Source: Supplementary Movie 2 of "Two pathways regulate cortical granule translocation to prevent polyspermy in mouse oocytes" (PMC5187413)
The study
Cortical granules are vesicles whose contents, released at fertilization, modify the zona pellucida around the egg. The authors film them in live mouse oocytes during meiotic maturation and test which cytoskeletal structures and motor proteins affect their distribution.

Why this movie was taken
It is the microtubule test. One oocyte, isolated from a mouse ovary and released into meiosis in culture, is treated with nocodazole (1 µM), which depolymerizes microtubules; DMSO-treated oocytes serve as controls elsewhere. The single greyscale channel is GFP-Rab27a, used as a live marker of cortical granules, seen as bright puncta. Single panel, confocal, maximum projection of typically three 0.65 µm sections. The printed clock is hh:mm, from -00:40 to 07:20 over 81 frames, about 6 min per frame on average (methods give 5 or 10 min). Zero is probably nuclear envelope breakdown, but this is not stated for the movie. No scale bar; the paper assumes an oocyte diameter of 75 µm.

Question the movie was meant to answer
With microtubules depolymerized, how are cortical granules distributed between the oocyte's centre and its cortex, and does this change during maturation?

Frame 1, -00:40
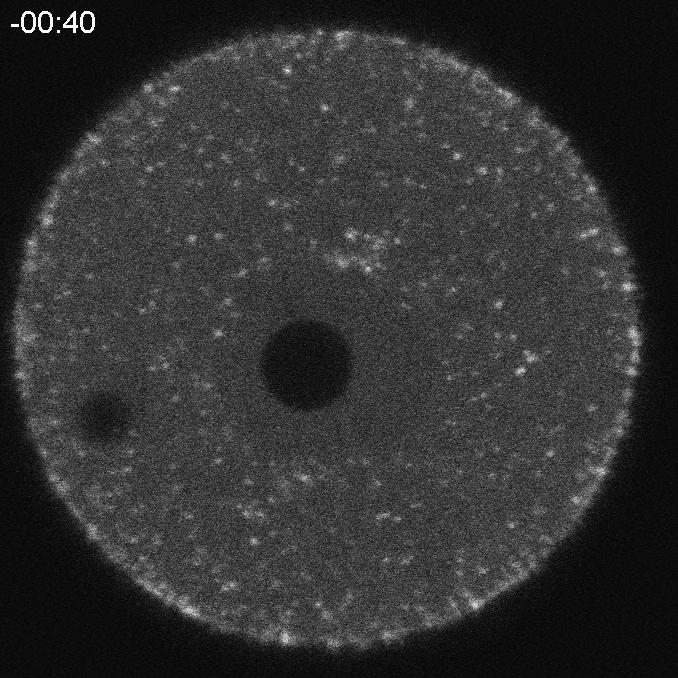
This is a fully grown mouse oocyte whose cortical granules, marked by GFP-Rab27a, must be docked beneath the plasma membrane before fertilization. Sperm entry then triggers their exocytosis, and the released contents, including the protease ovastacin, modify the zona pellucida so that further sperm cannot bind. Rab27a is a small GTPase that recruits effectors to secretory vesicles, in other cells often linking them to myosin motors. Granules could reach the cortex along microtubules or actin; in mouse oocytes, actin is known to carry other vesicles outward over long distances. Nocodazole removes the microtubule route, so if granules need it, the interior should stay populated as meiosis proceeds.

The oocyte still appears to be in prophase arrest. A granule-free central region, roughly 25 µm across on the assumed cell diameter, is probably the intact germinal vesicle, and the sharp disc within it, which excludes the marker, its nucleolus. That fits a zero set at nuclear envelope breakdown. Many granules already line the cortex in a nearly continuous rim, yet many others remain scattered through the cytoplasm, with a cluster beside the nucleus. The smaller dark body near the cortex is possibly a vacuole. The diffuse signal is probably Rab27a not bound to granules.

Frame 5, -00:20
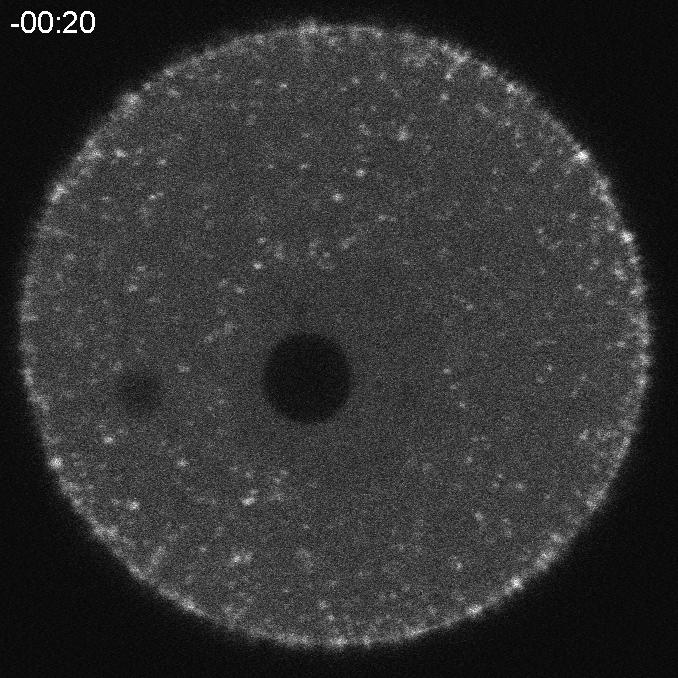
The oocyte stays in prophase arrest, and its interior keeps moving although microtubules should be depolymerized. The nucleolus remains sharp and round inside a granule-free area, so the germinal vesicle is probably still intact, as expected 20 minutes before the presumed breakdown. Around it, the granules are redistributed from one time point to the next: the cluster beside the nucleus has broken up or left the section, and other groups appear and vanish. The vacuole-like body also drops out of the section and returns closer to the nucleus, so some of this reshuffling could be bulk cytoplasmic flow or slight rotation of the cell.

Actin and myosin are likely drivers, since in mouse oocytes they move vesicles and stir the cytoplasm, but this movie does not test them. The cortical rim persists, so docked granules probably do not need microtubules to stay there over this period. The interior looks slightly sparser, especially on the side away from the vacuole, but a thin section cannot yet distinguish net outward transport from granules changing depth.

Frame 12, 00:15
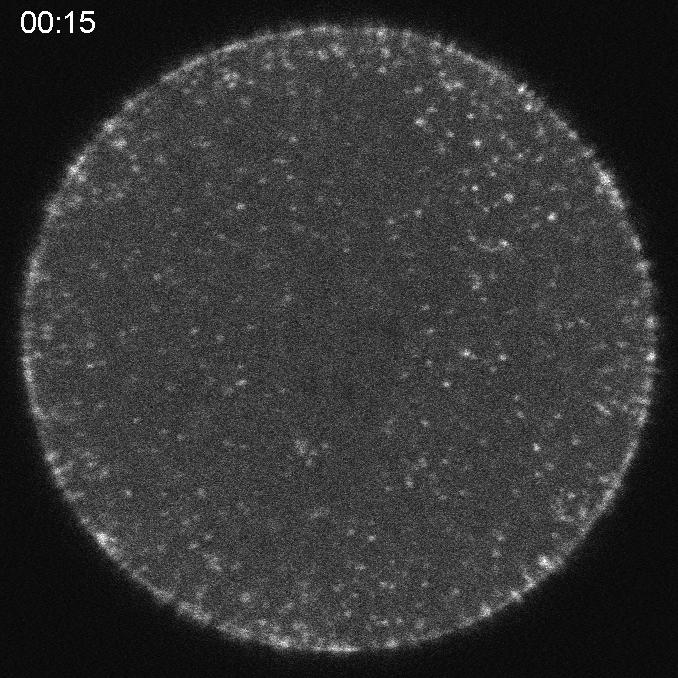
The oocyte has resumed meiosis, and its nuclear envelope breaks down at about clock zero. Until -00:15 the unbound marker is about a tenth dimmer in the germinal vesicle than in the cytoplasm; the contrast weakens over the next ten minutes and is gone by 00:00, as expected once the envelope stops excluding it. The nucleolus is still sharp and roughly 10 µm across at -00:05, so its blur at -00:10 was a passing change of focus. By 00:00 both it and the vacuole-like body are gone, so depth may contribute to that loss, and the mixing of unbound marker is the better sign of breakdown. CDK1 activity normally drives both nucleolar disassembly and envelope breakdown, and neither needs microtubules.

At 00:00 the former nuclear area is still granule-free and bordered by a few bright clusters; single granules appear in it from 00:05 and a dozen or so by 00:10. The granules have gained space in the centre rather than clearing from it. Their cortical rim persists, but many still lie deeper, especially in a patch beneath one stretch of cortex, so there is no net outward transport yet. Breakdown probably lets cytoplasmic flow or active transport mix granules inward; these frames cannot separate the two.

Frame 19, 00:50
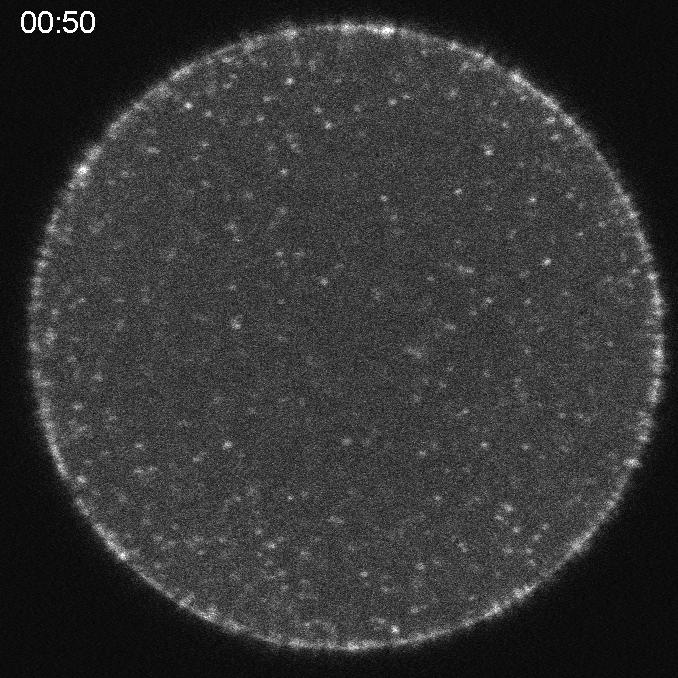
The granules keep moving through the oocyte more than half an hour after the presumed nuclear envelope breakdown, so this motility probably does not need microtubules. The patch beneath the cortex at 00:15 has largely dispersed by 00:20. Smaller groups then form and vanish at other places along the cortex, too quickly at five-minute sampling to follow single granules. By 00:50 the former nuclear area holds scattered granules like the cytoplasm around it, with no visible boundary left.

Just under the membrane, the layer of loose granules now looks thinner, while the rim is more even and nearly continuous. Some granules may have been captured at the cortex, where an actin-based tether could hold them. Because the thinning is recent and the layer was still crowded in places at 00:40, changing depth could also explain it. The centre is not clearing, so any net outward transport is still slight.

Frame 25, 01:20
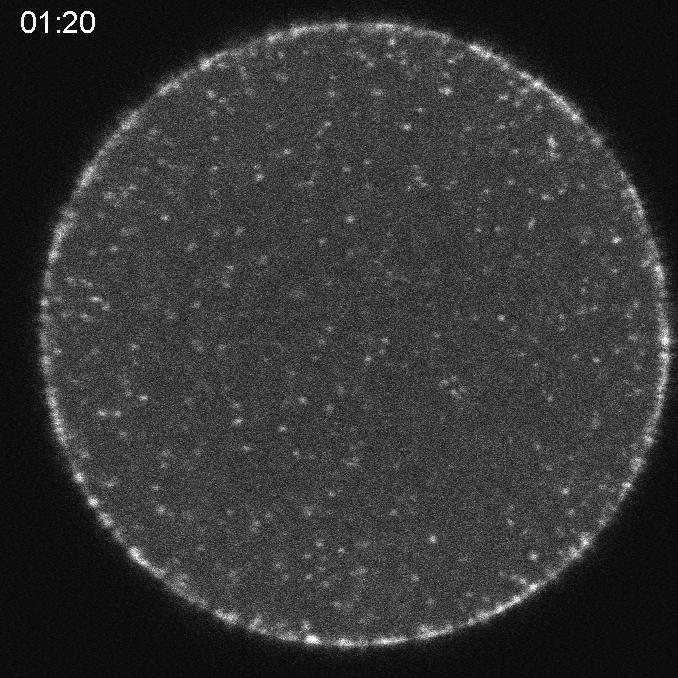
The oocyte keeps a nearly continuous cortical rim and a mobile population scattered through the cytoplasm, including the centre, but the balance between them has begun to tip outward. Granules crowd beneath parts of the cortex again at 00:55 and 01:00, so the thin layer of 00:50 was partly a fluctuation. By 01:15 and 01:20, however, the layer 3–8 µm beneath the membrane holds about a fifth fewer granules than at 00:55–01:05, while deeper cytoplasm is as populated as before. The rim becomes slightly brighter, by less than a tenth, as the unbound signal stays constant.

Loss from the nearest layer together with a gain in the rim fits capture of granules that already lie close to the cortex. Granules also still exchange between regions and depths, because crowding shifts from place to place every few minutes. Some appear as short rows or pairs, as at 01:10. These could be neighbours travelling together, or one moving granule caught at different positions in the projected sections, so they are not proof of clusters or tracks. Continued movement is consistent with actin-based transport or stirring, and any delivery from the centre is still too slow to see.

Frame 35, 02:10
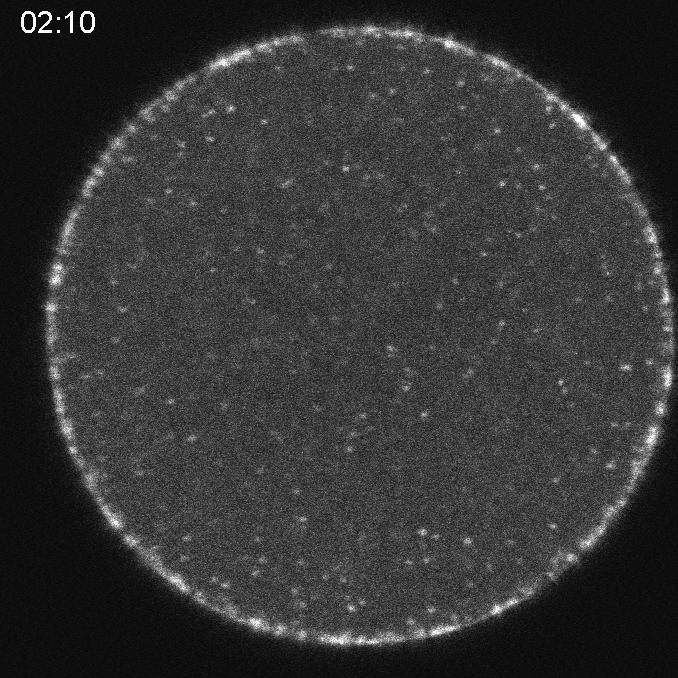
The oocyte is clearing granules from its cytoplasm, although microtubules should be depolymerized. Total interior numbers hold through 01:45, then fall by a little over a quarter by 02:10, and this time the loss reaches both the layer beneath the cortex and the deep cytoplasm. It continues the thinning of the subcortical layer that was already under way by 01:20. Meanwhile the rim brightens a little further and the unbound signal stays constant, so photobleaching cannot explain the loss, and granules moving from cytoplasm to cortex are the simplest account.

Some granules form short rows, as at 01:45, 01:55 and 02:10. Elongated granules across the whole cell share one scanning-related orientation, and neighbouring granules show no preference for lining up toward the membrane, so these rows say nothing about radial transport. Actin-based transport followed by cortical capture would fit. Clearance is partial, with granules still scattered through the centre, and a change of depth is not fully excluded.

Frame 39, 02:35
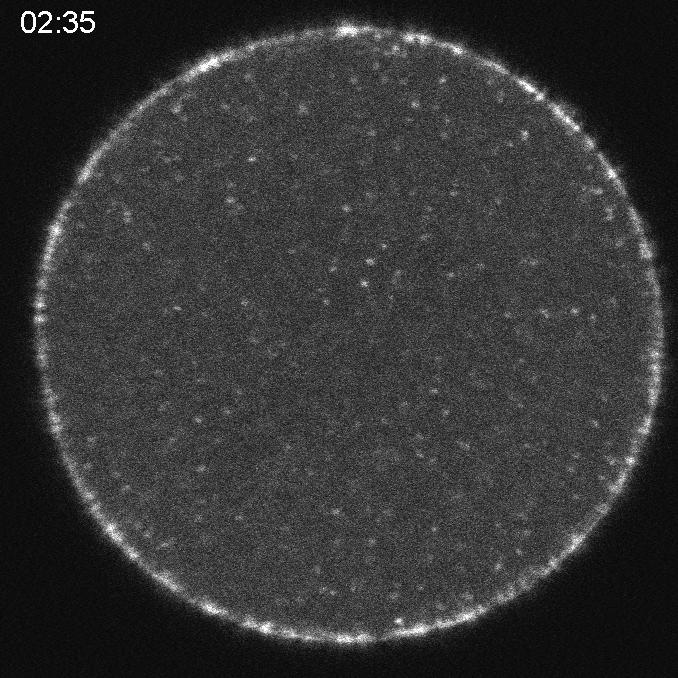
The oocyte keeps its cytoplasm sparsely populated through this interval. With about 40 minutes of low density since 01:55, a lasting loss of interior granules is more likely than a passing change of depth. Clearance advances little within these 25 minutes: granules still reach the centre at 02:35, including a small group there. A loose collection beneath one stretch of cortex at 02:15 has mostly gone by 02:20, so local crowding still comes and goes within minutes, as it did earlier.

Slow capture from a mixed cytoplasm could produce this pattern: actin-driven movement would bring granules to the cortex at random, and tethers there would retain most of them. No individual capture is resolved, but the rim supports the idea. It does not change between 02:15 and 02:35, yet it is now about a third brighter than at -00:40, while the unbound signal in the cytoplasm is the same. The rim has no large granule-free gap in this section, so the cortex shows no sign of the granule-free domain that chromosomes induce when they come close to it.

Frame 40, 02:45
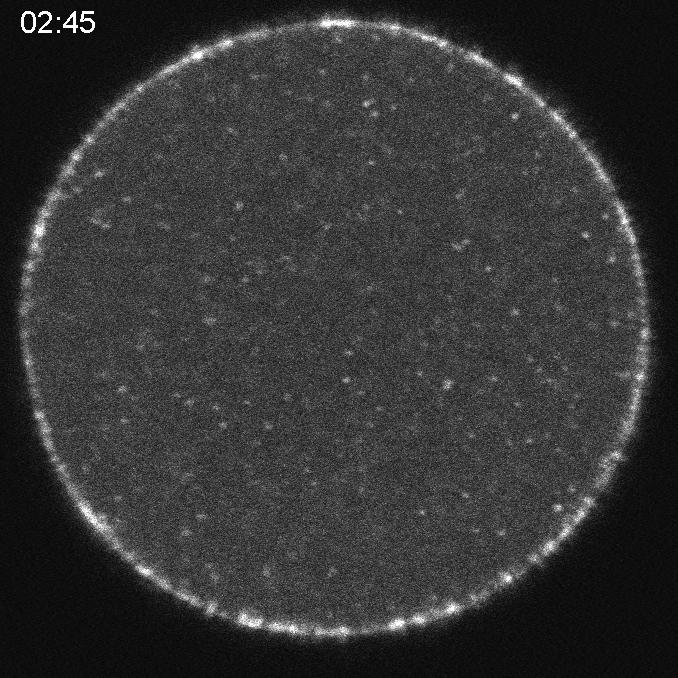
The oocyte clears a little more of its subcortical cytoplasm: the layer 3–8 µm beneath the membrane holds about a third fewer granules than ten minutes earlier, while the deep cytoplasm changes little. The low density seen since 01:55 has now lasted about 50 minutes. The whole cell has also shifted by about 2 µm, so some of this last step could be a slightly different section, but the lateral shift alone would not remove granules. The small group near the centre at 02:35 has dispersed or left the section, and single granules now lie elsewhere. The remaining granules are therefore still moving, probably by actin-based transport or stirring.

The layer just beneath the membrane is mostly thin, with a few granules lying close to the rim along one flank. These could be arriving, leaving or passing by. The rim itself looks more beaded there, which could reflect docked granules regrouping or a slight change of section; it remains nearly continuous, with no large granule-free domain.

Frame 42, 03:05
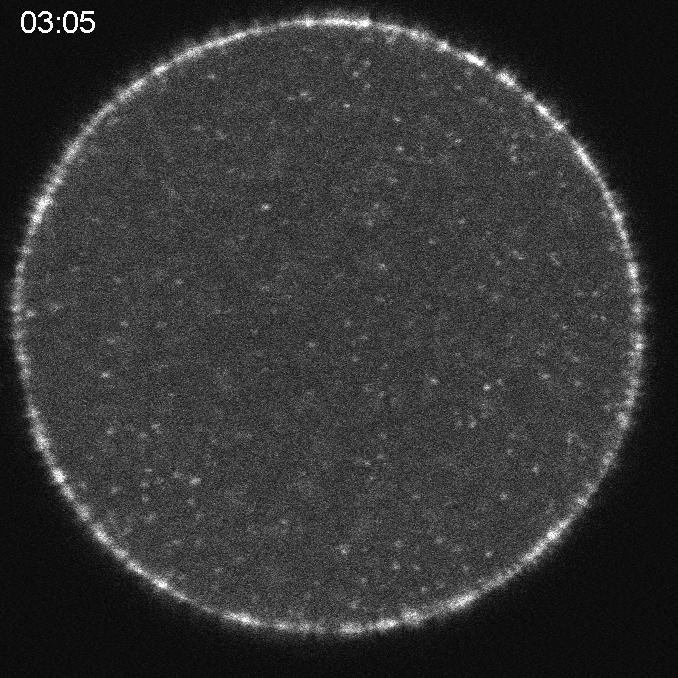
The oocyte holds a steady state more than it clears: its cytoplasm stays sparsely populated, but granules still occupy the centre at 03:05, about 70 minutes after the density fell. The interior looks emptiest at 02:50. By 03:05 a loose group lies inward of one stretch of cortex and others are scattered beneath the neighbouring stretch, so the 02:50 dip was probably local exchange or a change of depth rather than another round of capture. The clock skips 15 minutes between these two time points, too long to tell which granules arrived or left.

The earlier loss followed by this plateau could mean that actin-based transport has already delivered the easily captured granules, or that arrivals are now balanced by granules leaving the cortex. The beading noted along one flank at 02:45 has evened out, suggesting a shift of section or small movements of docked granules. The rim still has no large granule-free domain.

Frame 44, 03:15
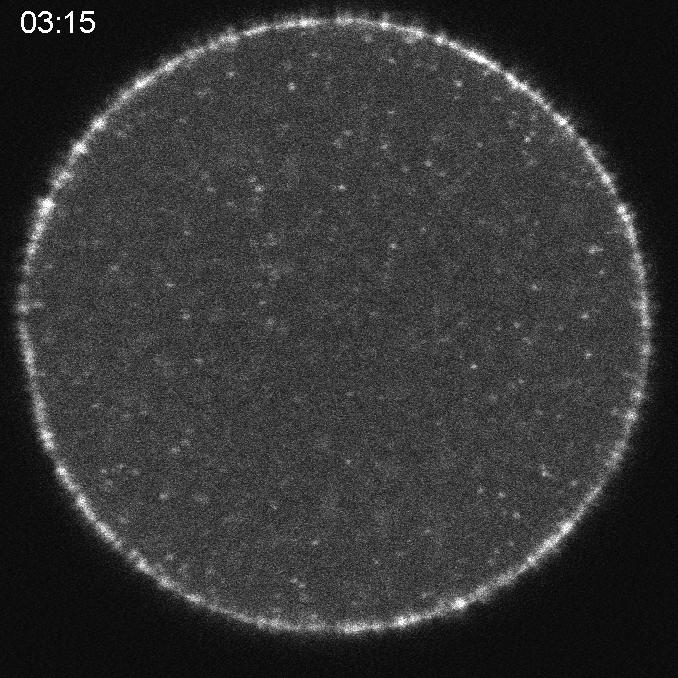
The oocyte remains on its plateau: the cytoplasm is still sparsely populated, about 80 minutes after the density fell, but clearance does not visibly advance. The loose granules that lay inward of two stretches of cortex at 03:05 have largely dispersed by 03:10. A small group appears near the centre at 03:10, and by 03:15 other granules are strung out between the centre and another part of the cortex. This turnover within five minutes supports local exchange rather than progressive emptying, probably through actin-based transport or stirring, since microtubules should be gone.

One small group is seen in all three time points roughly 4–6 µm beneath the same stretch of cortex, without joining the rim. Being near the membrane therefore may not guarantee quick capture, although different granules could be passing through that place. The rim is somewhat more beaded at 03:15 but remains nearly continuous, so docked granules are being retained and no granule-free domain has formed in this section.

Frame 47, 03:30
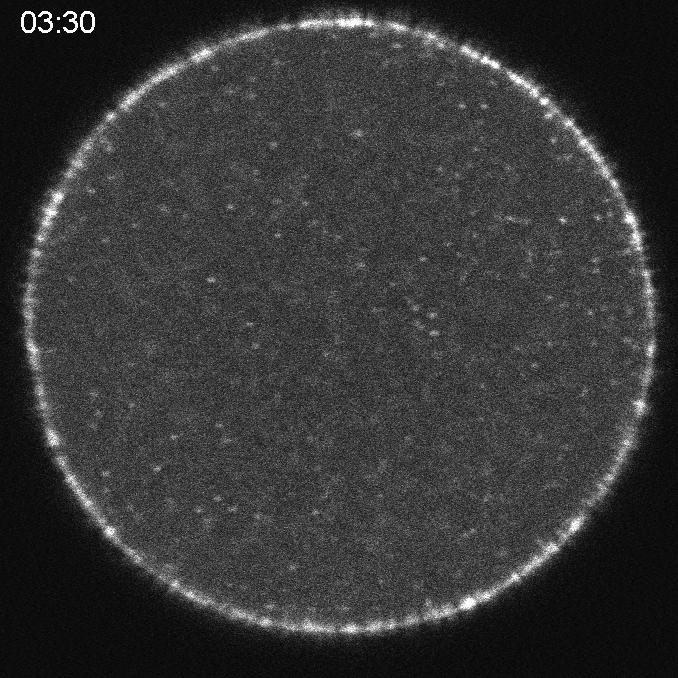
The oocyte stays on its plateau, now about 95 minutes after the density fell, and its granules separate into a stable docked pool and a restless interior one. An especially bright spot in the rim, probably several docked granules, keeps its place at all four time points, shifting only with the cell. Interior granules, by contrast, rearrange at every five-minute step. The cell has therefore not rotated much in this plane, so the reshuffling is probably actin-based transport or internal flow. Cortical tethering that does not need microtubules would explain the lasting rim.

Granules still come close to the centre: several are scattered there at 03:25, and a loose group of about five lies roughly 10 µm from it at 03:30. A short streak near one flank at 03:30 is probably a granule moving while it was scanned; streaks elsewhere in the cell share its orientation, so it does not show transport toward the cortex. The rim dims briefly along one short stretch at 03:25 but is continuous again by 03:30, so this is not a granule-free domain.

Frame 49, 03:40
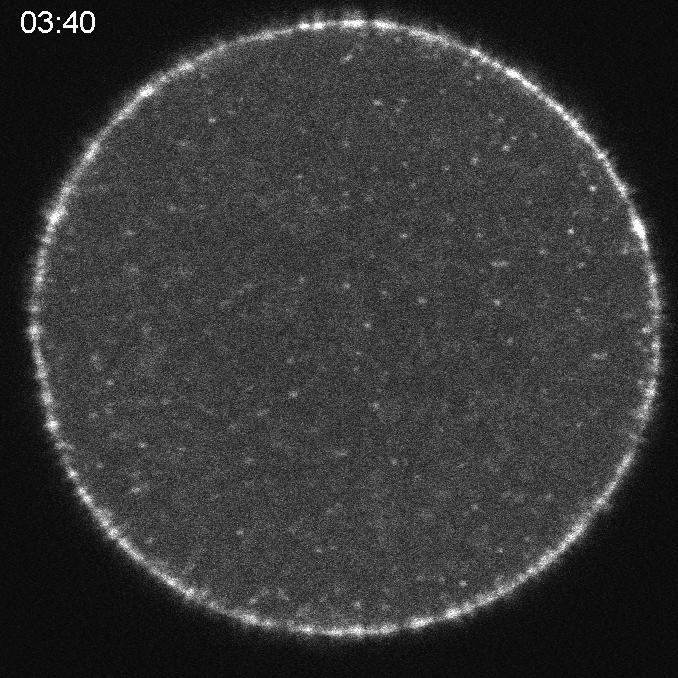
The oocyte stays on its plateau, about 105 minutes after the density fell, with interior granules still reshuffling and no net clearance toward the cortex. The loose group of five near the centre at 03:30 is no longer there at 03:35. By 03:40 single granules are scattered through the centre, and others lie a few micrometres beneath two separate stretches of cortex. Transport or stirring without microtubules therefore still keeps a residual pool circulating.

The docked pool looks less fixed than the last note implied: one of the brightest rim spots at 03:30 is not distinct at 03:35, and that stretch is smoother by 03:40, whereas a bright patch on another flank persists throughout. Docked granules are probably shifting sideways or in depth within the cortical layer. Exocytosis is possible, but no rim gap opens there. Coverage as a whole is maintained, so retention at the cortex probably does not need microtubules, and no granule-free domain has formed in this section.

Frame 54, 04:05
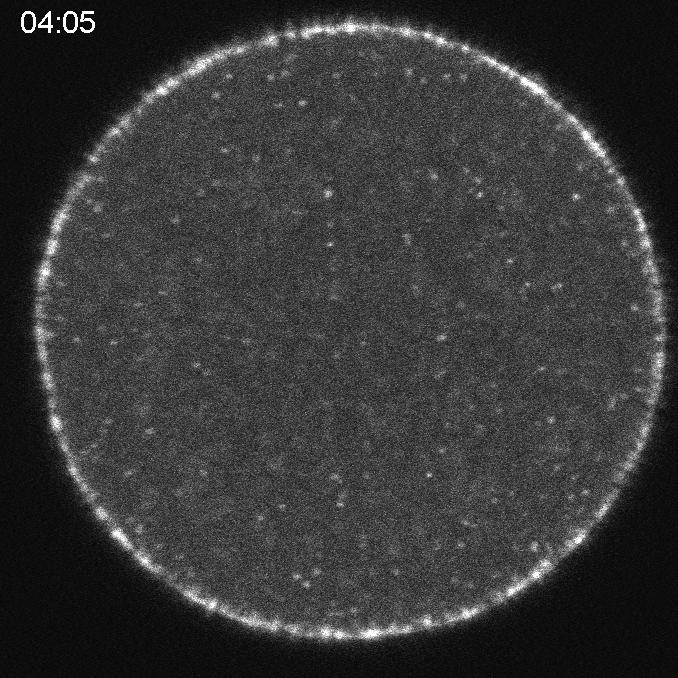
The oocyte stays on its plateau, now about 130 minutes after the density fell. Its residual granules still circulate between centre and periphery with no visible further clearance. A small group lies about 6 µm from the centre at 03:50 and is not there five minutes later. By 04:05 single granules remain scattered through the interior, and a trio sits several micrometres beneath the cortex. This favours arrivals balanced by departures, or a pool that is rarely captured, over slow emptying.

In the rim, the bright patch on one flank holds its place through 04:00, then is less concentrated among neighbouring spots at 04:05. Docked granules have probably regrouped or shifted in depth; no gap opens there to suggest local exocytosis. In other work, actin can bring chromosomes to the cortex without microtubules, where they induce a granule-free domain. None is visible in this section, but the marker does not show the chromosomes, and such a domain could lie outside it.

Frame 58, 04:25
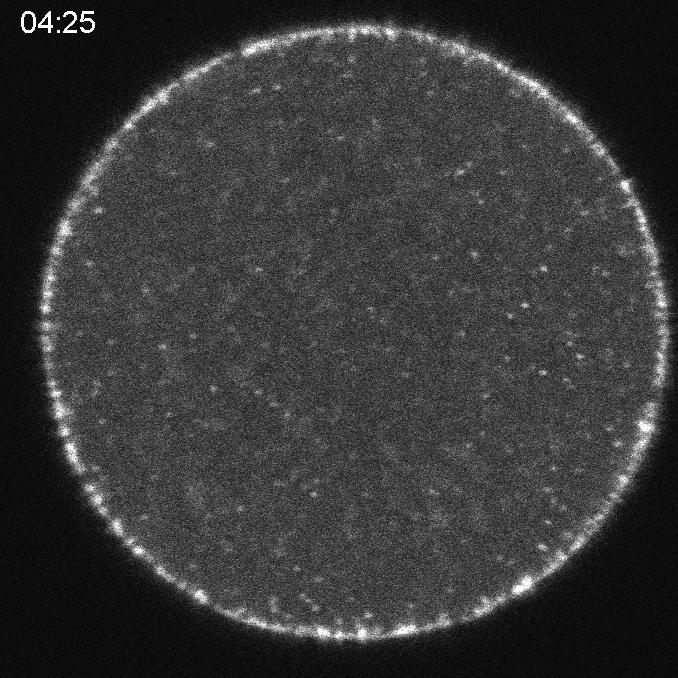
The oocyte stays on its plateau, now about 150 minutes after the density fell, with interior granules still moving but no further net clearance. Positions change at every five-minute step: the trio beneath the cortex at 04:05 is not recognisable by 04:10, and at 04:25 a short row lies about 10 µm from the centre, either neighbours or one granule caught repeatedly.

Mixing may not be uniform. One half of the cell usually holds more granules, while a broad sector opposite stays sparse. Local supply, flow pattern or a slightly tilted section could explain this. A few granules also appear about 5–6 µm beneath the same stretch of cortex at all five time points, although they need not be the same ones. Proximity alone therefore probably does not ensure capture.

The docked pool keeps regrouping: bright spots shift along the rim, and one flank is more beaded by 04:25. Coverage persists without microtubules, with no large granule-free domain in this section.

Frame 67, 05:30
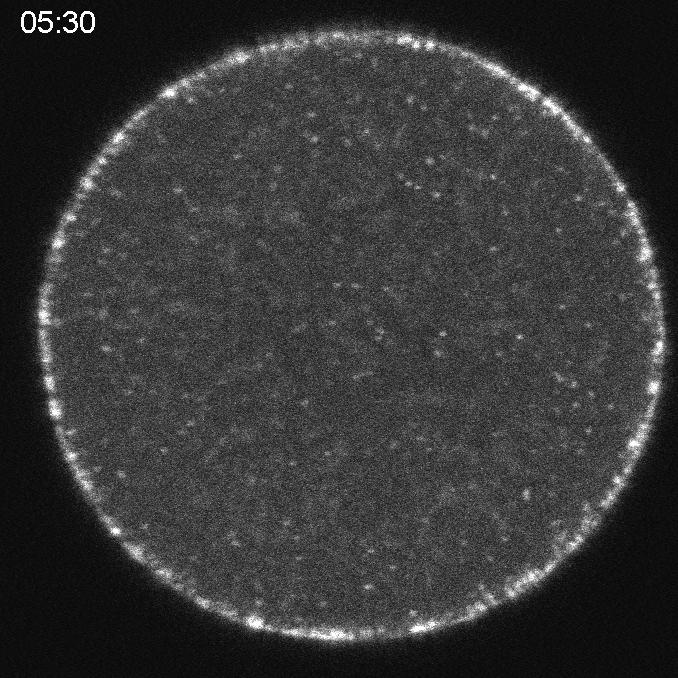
The oocyte is no longer clearing its cytoplasm, about 215 minutes after the density fell; through this hour the interior holds slightly more granules, by about a tenth, than in the sparse period before 04:25. Granules still reach the centre: about a dozen lie within roughly 10 µm of it at 05:30, so this pool is not draining outward even slowly. The uneven mixing proposed at 04:25 was temporary, because the half away from the usual supply is well populated by 05:00 and 05:30, while other sectors are sparse. Shifting flow or actin-based transport would explain that better than a fixed source.

No spindle-shaped granule-free area has appeared, more than five hours after envelope breakdown. In a control oocyte of the same study one is visible by about this time, so its absence fits effective microtubule loss, although a spindle could lie outside this thin section.

The docked layer keeps regrouping. A bright cluster on one flank disperses into an even rim by 05:00, and at 05:30 loose granules lie 2–4 µm beneath the neighbouring cortex. Coverage remains nearly complete, so tethering probably does not need microtubules.

